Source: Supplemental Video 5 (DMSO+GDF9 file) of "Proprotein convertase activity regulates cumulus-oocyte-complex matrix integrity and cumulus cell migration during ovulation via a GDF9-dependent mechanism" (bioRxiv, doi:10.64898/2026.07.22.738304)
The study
The authors isolate cumulus-oocyte complexes (an oocyte surrounded by cumulus cells) from hormone-primed CD-1 mice, mature them in culture, and test what proprotein convertases do in the cumulus cells, using a pan-inhibitor called PCI. Some cultures also receive recombinant mouse GDF9, a TGF-β family ligand secreted by the oocyte.

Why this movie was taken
It belongs to an experiment comparing complexes with or without PCI and with or without GDF9. This file is labelled DMSO+GDF9: solvent control without PCI, plus GDF9 (500 ng/mL in the methods). Transmitted-light time-lapse in an EmbryoScope+ incubator, with no fluorescent marker. Eight panels, wells 9 to 16, one complex per microwell; the last grid position is empty. The bright ring is taken to be the microwell edge. The medium contains serum and EGF. The printed clock runs from 0.4 to 15.8 h; the methods state images every 10 min, but the file has only 69 frames. No scale bar.

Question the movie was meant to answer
How do complexes given GDF9 without the inhibitor look and behave over about 16 h of maturation?

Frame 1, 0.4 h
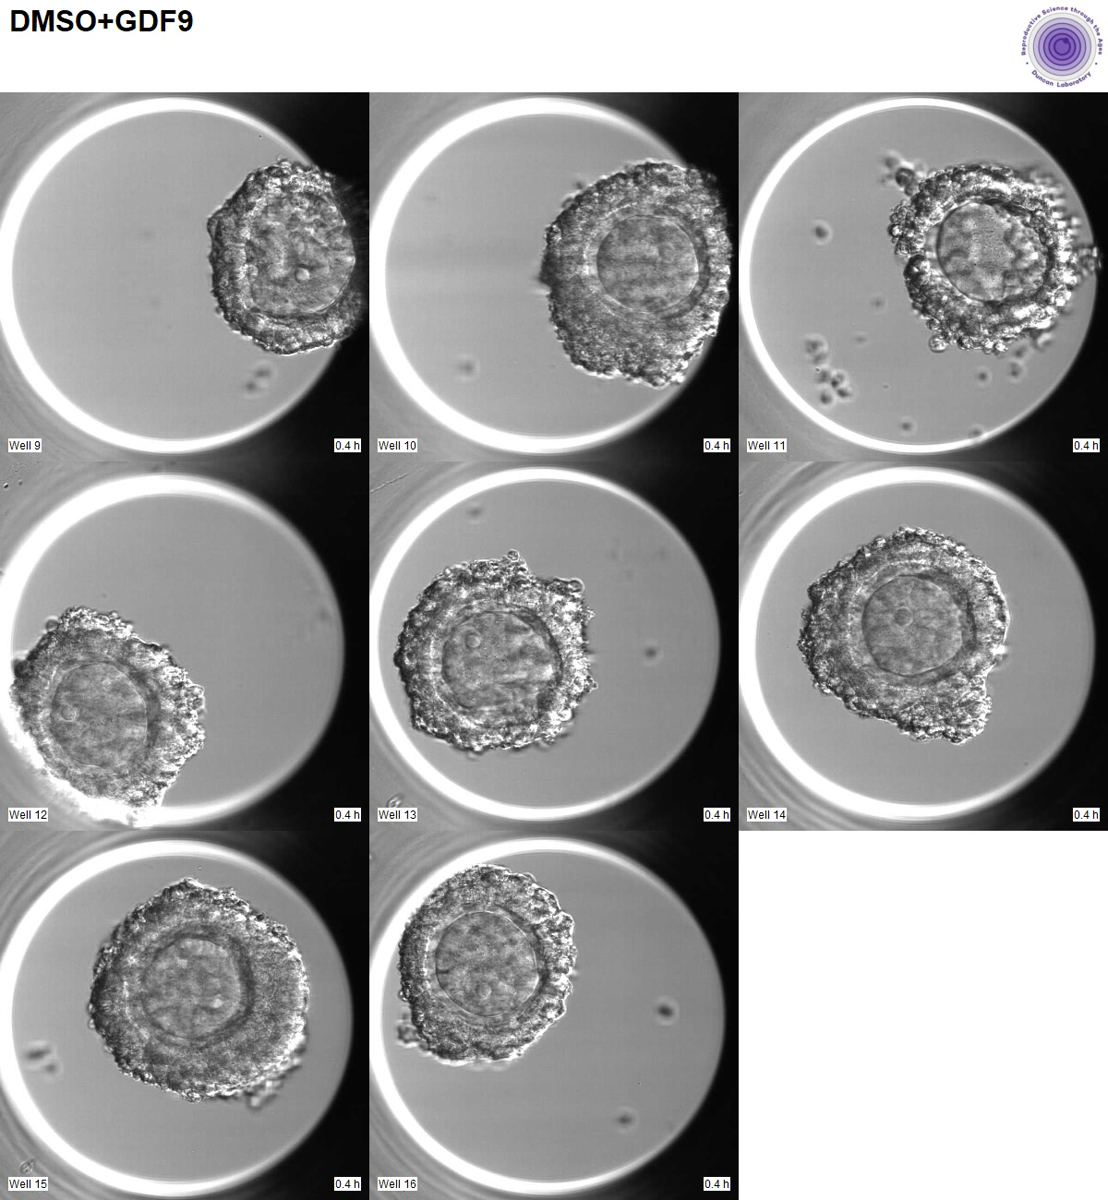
Each microwell holds one cumulus-oocyte complex: a large oocyte in its zona pellucida, wrapped in layers of small somatic cumulus cells. In the follicle, cumulus cells feed the oocyte through gap junctions on fine projections that cross the zona, and they help hold it in meiotic arrest. The ovulatory surge, relayed by EGF-like ligands, lifts that arrest. Together with oocyte-secreted GDF9 acting through SMAD2/3, EGF receptor signalling makes cumulus cells switch on genes such as *Has2*, *Ptgs2* and *Tnfaip6*. They then spin out a crosslinked hyaluronan matrix that pushes them apart, called expansion. Here EGF, serum and added GDF9 supply those cues with proprotein convertases uninhibited, so this arm shows what GDF9-supplied complexes do when these enzymes can work.

At 0.4 h the complexes are still unexpanded. Cumulus cells pack tightly against one another and the zona, with sharp outer borders in most wells, as expected before much matrix has been made. Cumulus thickness varies, so the complexes start unequal; well 11 has a looser edge and several detached cells, probably from handling. A single small round body shows inside the oocytes of wells 9, 12, 13 and 14, and more faintly in well 16. It is probably the nucleolus of an intact germinal vesicle, so these oocytes are still in, or only just leaving, prophase arrest; overlying cells hide the others.

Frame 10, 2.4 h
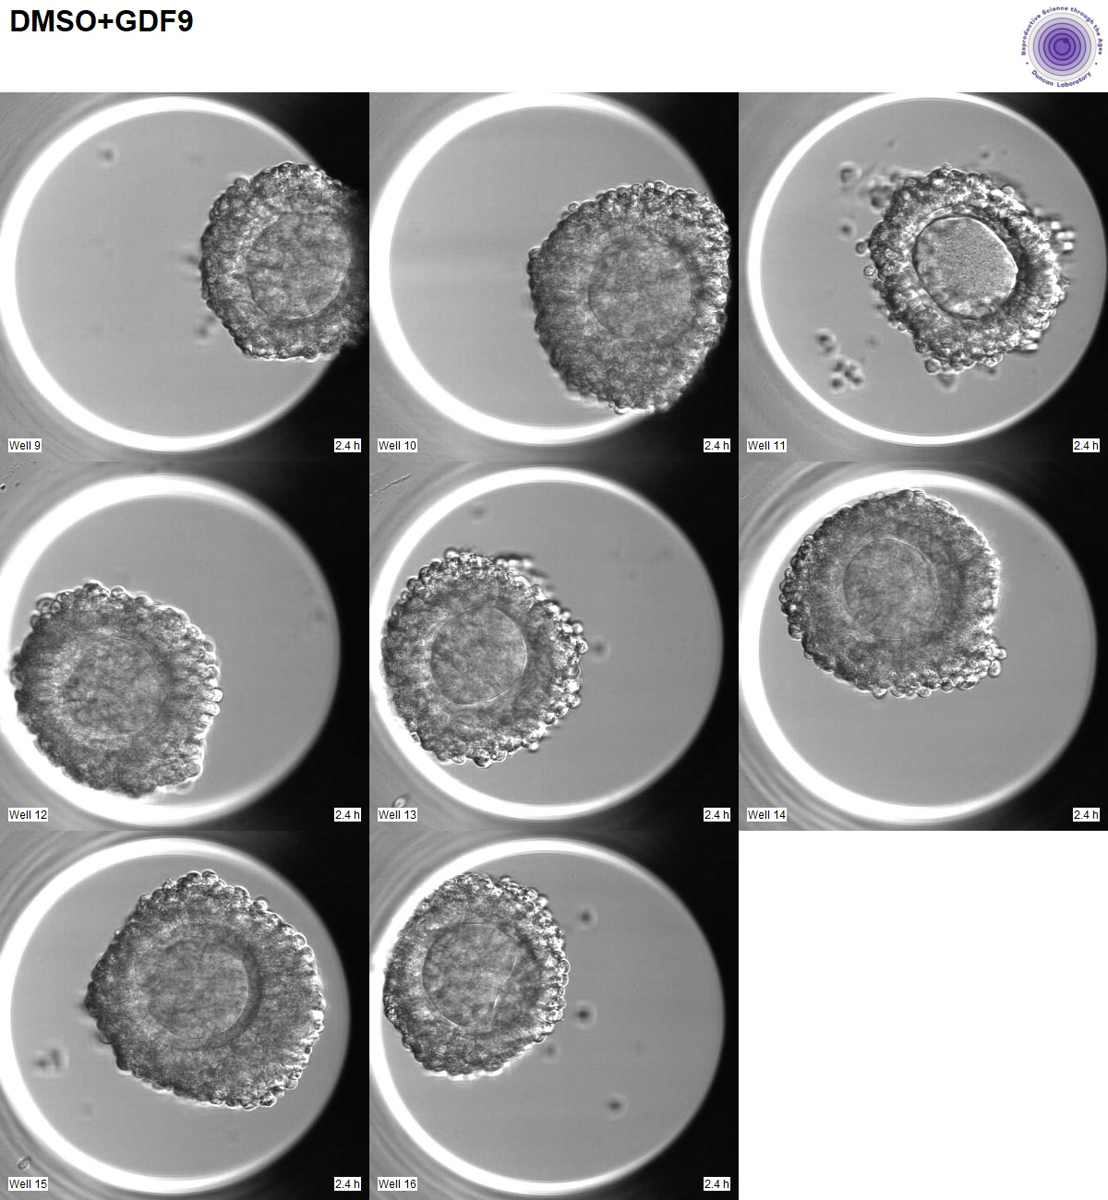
The oocytes have probably resumed meiosis, and the outer cumulus cells are loosening from one another, though the complexes have barely expanded. The nucleolus-like bodies disappear almost together: they are last seen at 0.6 h in wells 12–14 and at 0.8 h in wells 9 and 16 and in well 11, where one came into view at 0.6 h. None remains visible at 1.0 h. Germinal vesicle breakdown fits, because denuded mouse oocytes in the same type of incubator lose the vesicle at about 1.0 h [PMC10239409]. Some complexes also shifted, but a focus change is unlikely to hide six nucleoli within half an hour.

In most wells, the smooth or ragged border has gradually become a scalloped rim of separate, rounded cells, clearest in wells 10, 12, 13 and 15. Complex outlines have widened by only a few percent, and the cells nearest the zona remain packed. Hyaluronan build-up in mouse complexes usually lags *Has2* induction by a few hours, so this rounding probably reflects EGF receptor/ERK-driven changes in cytoskeleton and cell contacts, with little matrix yet. Such remodelling is known to help mouse cumulus cells detach [PMC5805282]. Recovery from handling could contribute.

Well 11's oocyte has a sharper outline, flattened on one side; its thinner, looser cumulus makes it an outlier, and its health is uncertain.

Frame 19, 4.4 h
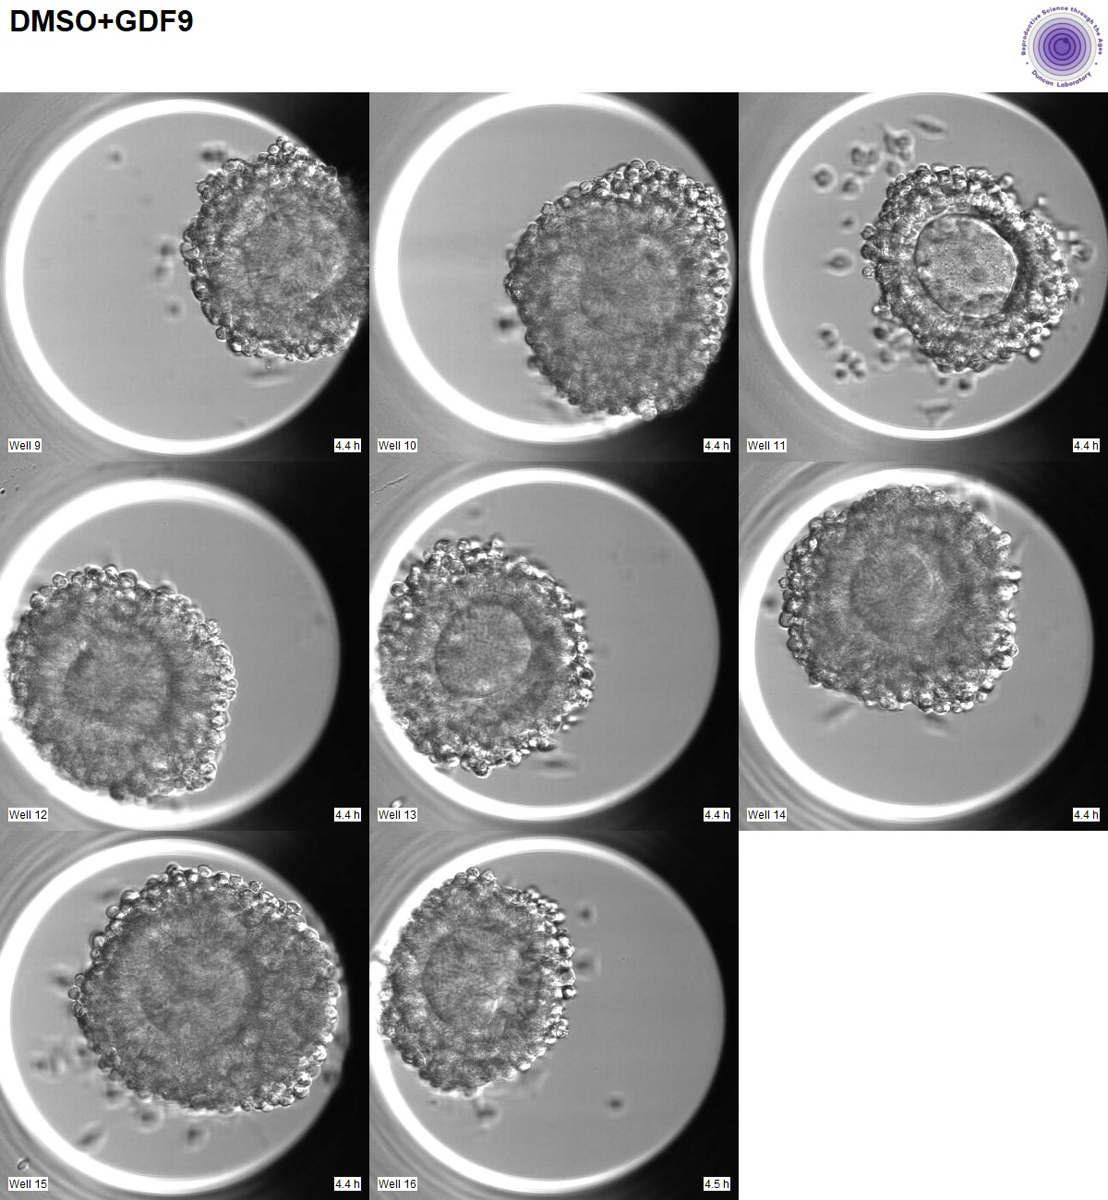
Expansion has now begun in most complexes: the cumulus mass is swelling outward, led by its outer layers. Diameters have grown gradually, by roughly a tenth in wells 10, 14 and 15, and well 14's notched border has filled out. Rounded cells now stand apart several deep at the rim, while those around the zona stay packed. This timing fits early hyaluronan build-up after *Has2* induction, with the hydrated matrix probably pushing cells apart where they are least confined. Flattening or rotation could add to the apparent widening, and the matrix itself is unseen.

Detached cells in well 11, and blurred cells beneath wells 13–15, have become elongated or spread, so some cumulus cells are probably adhering to the well floor and crawling. Well 11's complex has widened little.

Oocyte borders have blurred in several wells, probably behind thicker cumulus or through a focus shift, so meiotic progress remains unreadable.

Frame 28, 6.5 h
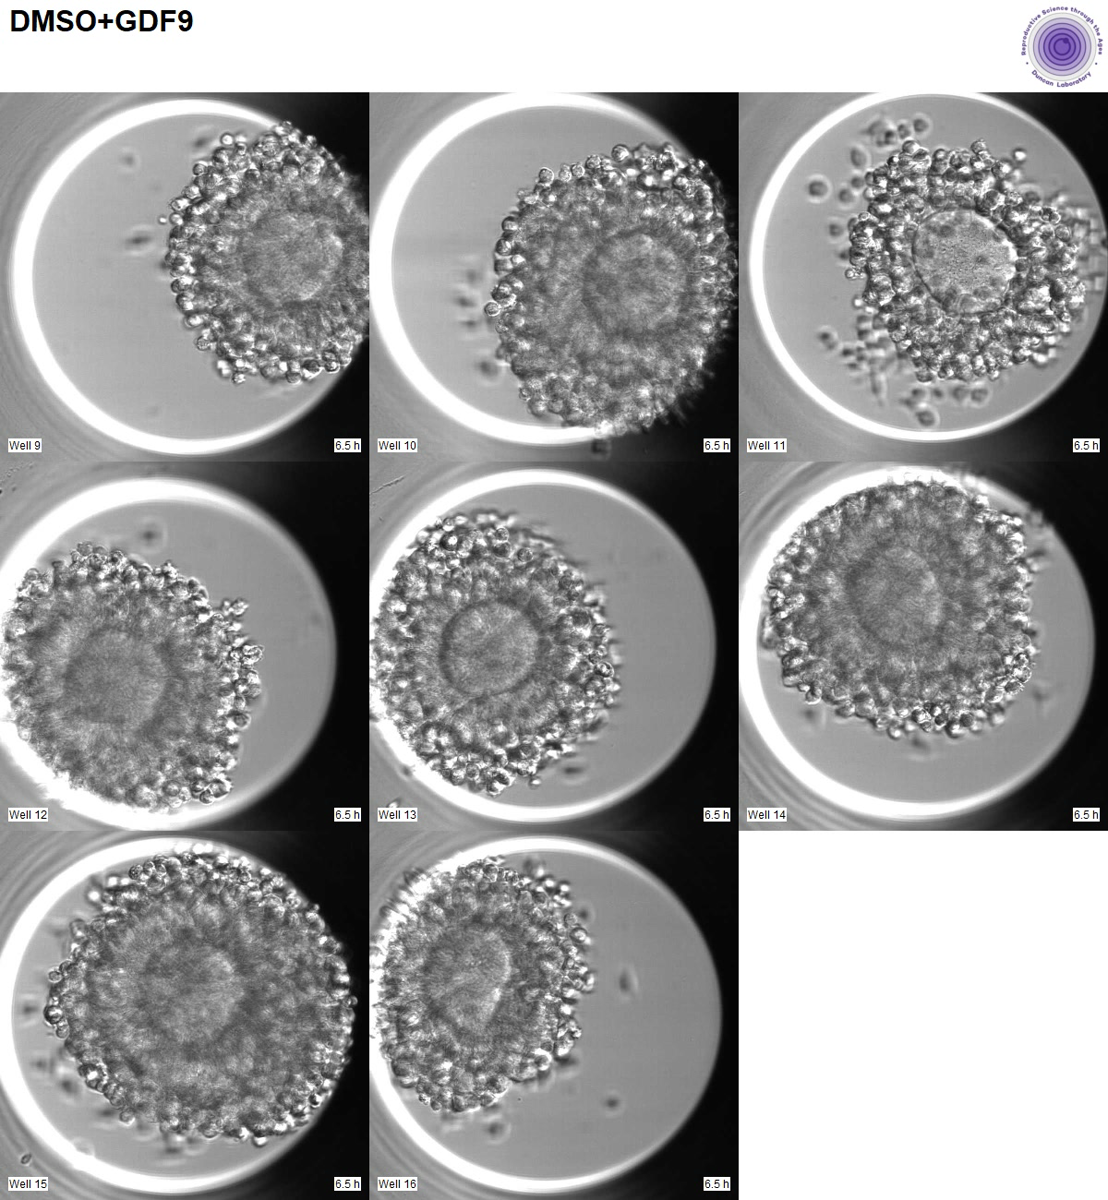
Expansion has moved from the rim into the body of the cumulus, and it now involves every complex. Diameters have risen steadily by roughly 10–20% since 4.4 h, while the oocytes show no matching enlargement, so the growth lies in the cumulus. Rounded cells now stand apart several layers deep, and in wells 9, 10, 12 and 13 the deeper cells form radial streaks between oocyte and rim. This fits accumulating hyaluronan, probably crosslinked by TNFAIP6-transferred heavy chains from serum inter-α-inhibitor, which would let the cells separate yet stay together. Cells nearest the zona remain closest packed, perhaps anchored by their transzonal projections.

Well 11 has caught up: its thin cumulus has loosened and widened, so its cells are responsive despite the poor start. Many of its detached cells have rounded up again, so their earlier spreading was at least partly transient.

Several oocyte outlines are clearer, perhaps because overlying cells have parted or focus shifted. No polar body is identifiable.

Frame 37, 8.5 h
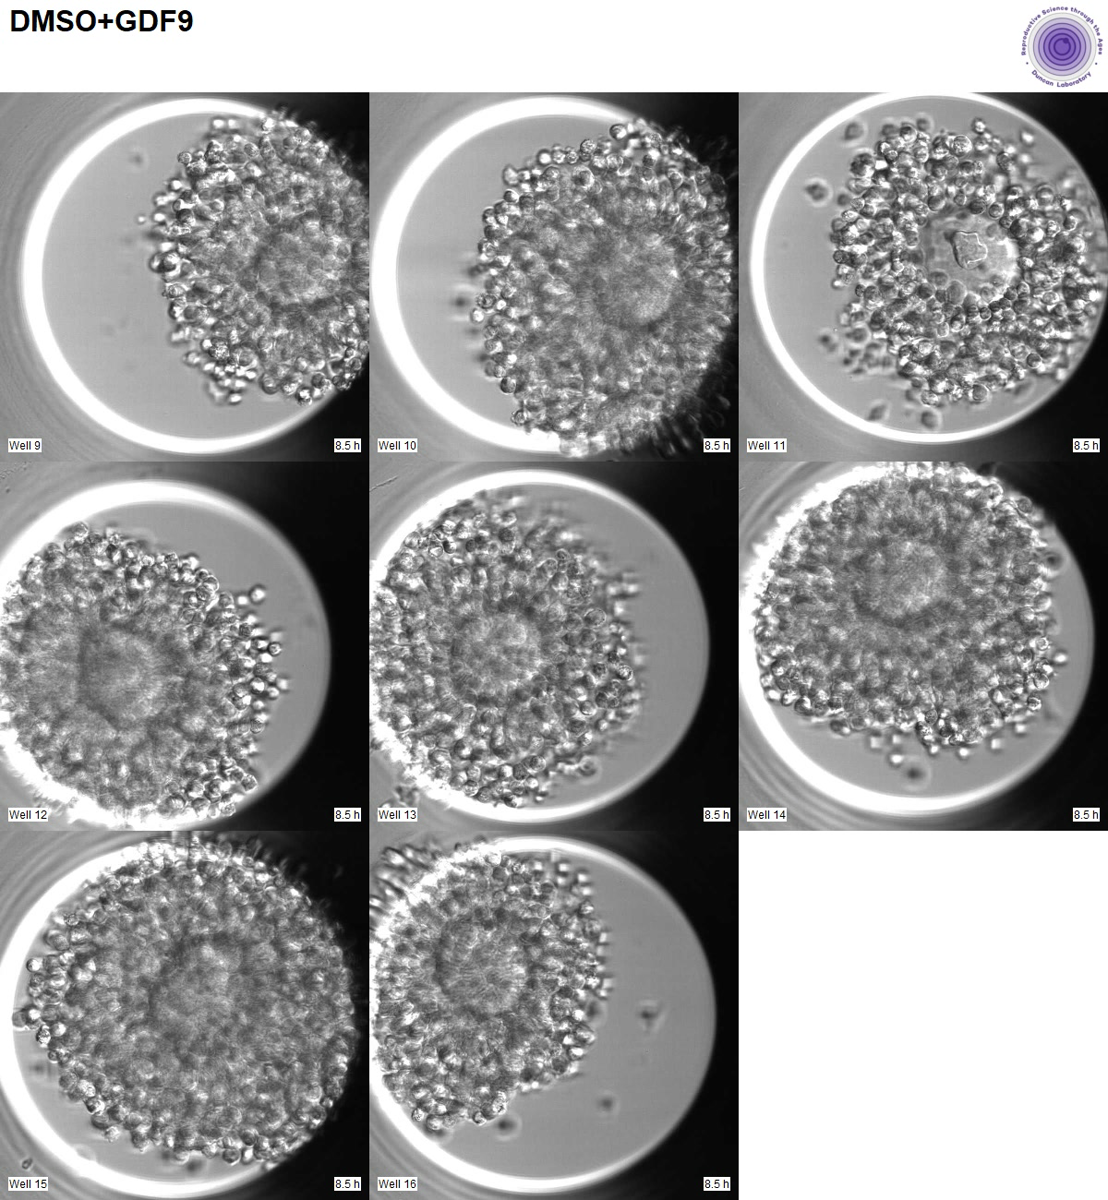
Expansion is continuing at a steady pace and now loosens most of the cumulus depth. Where their borders can be followed, complexes have widened by roughly another tenth, and rounded cells stand apart through the mid-layers, clearest in wells 9, 13, 15 and 16. This is the window in which complexes from young mice expand fastest in the same type of incubator [PMC10652338]. Short groups of cells project from the rims of wells 12–14, yet few cells escape, as expected if hyaluronan is accumulating while its crosslinks keep the cells together. Several complexes have lain against the microwell wall on one side from early on; those in wells 14 and 15 now nearly fill their wells, so the wall may hinder further spread.

Well 11's oocyte, the least covered, is probably extruding its first polar body. At 8.3 h a pale rounded outline appears over the oocyte, and by 8.5 h it is a sharp, jagged-edged body two to three cumulus cells across. Its size is too large for one rounded cumulus cell, and denuded mouse oocytes complete this step at about 8.5 h [PMC10239409]; the study's own denuded control carries a similarly crumpled polar body at that age. Focus shifts in the same frames, so the exact moment is uncertain.

Well 11's expanding cumulus has engulfed or abutted some of its formerly separate cells. In well 16, a detached cell stretches out, shifts position, then shortens, so it is alive and motile. Overlying cells hide meiotic stage in the other wells.

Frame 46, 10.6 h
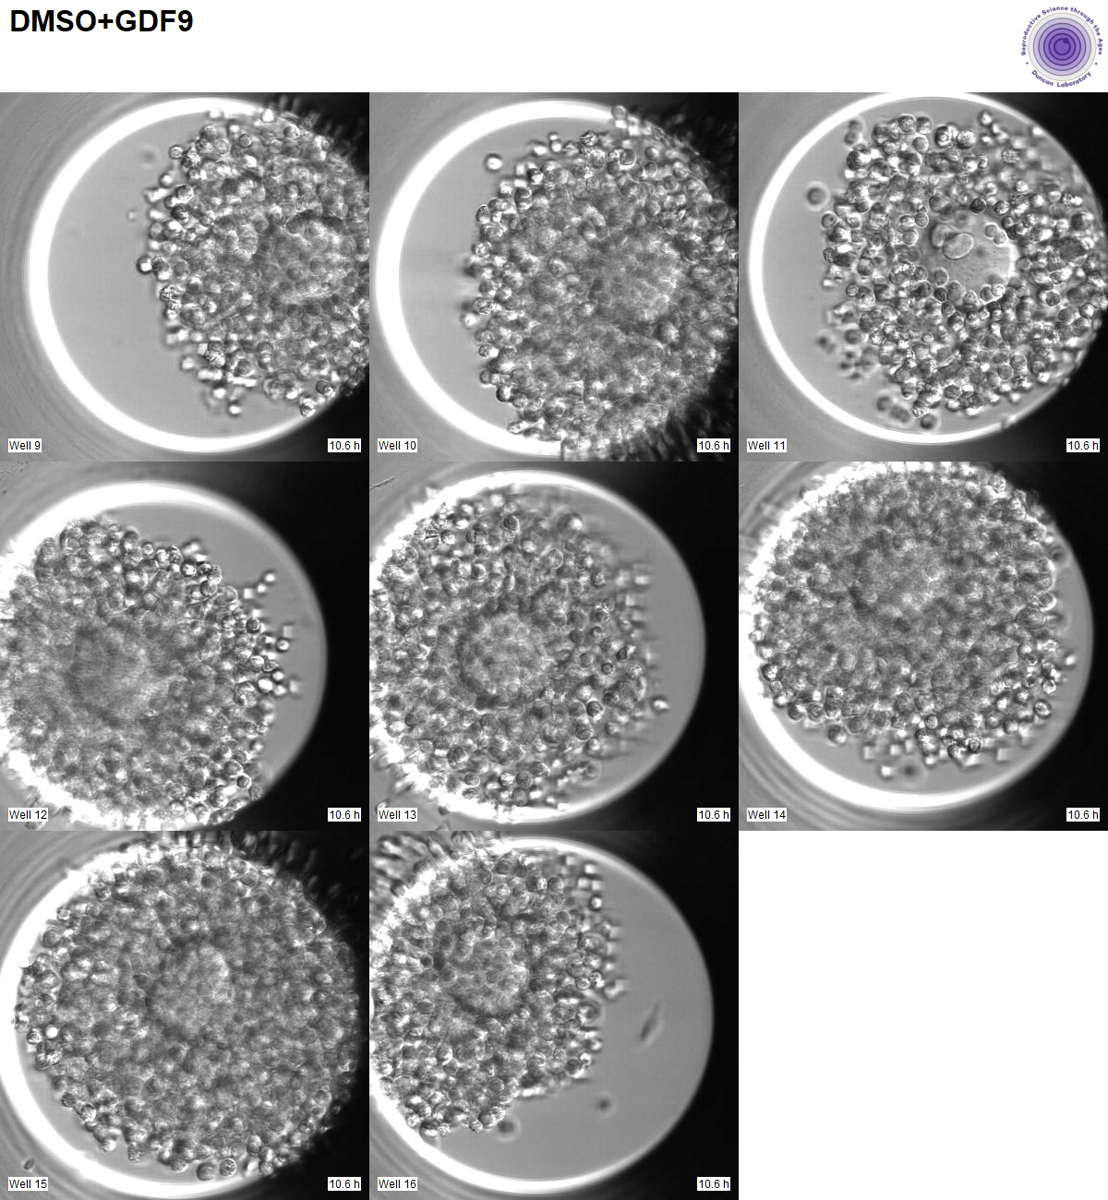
Expansion has slowed but deepened: borders that can be followed move out by only about 5–10% of the complex radius, and the change is now mostly inside the cumulus. The radial streaks in wells 10, 13 and 16 have given way to more rounded, separate cells. Over the oocytes of wells 9, 13 and 16, however, a mosaic of touching, polygonal cells comes into view. The innermost cumulus therefore stays more cohesive than the outer layers, perhaps through residual junctions and attachment to the zona; thinning of the cells above, or focus, probably made it visible. Slowing would fit waning hyaluronan synthesis, with wall contact adding resistance where complexes nearly fill their wells, as in 14 and 15. One rim cell in well 10 has moved gradually outward, but most remain held in the mass, as expected of a crosslinked matrix.

In well 11, the jagged body over the oocyte becomes a smooth oval by 8.8 h and two adjoining smooth lobes by 9.0 h, each about two cumulus cells wide. The lobes stay together to 10.6 h, with one drifting out of focus. A first polar body that has divided or fragmented explains this best; a collapsing oocyte does not, because the oocyte keeps its full outline. Well 16's detached cell has elongated again, so it stays motile.

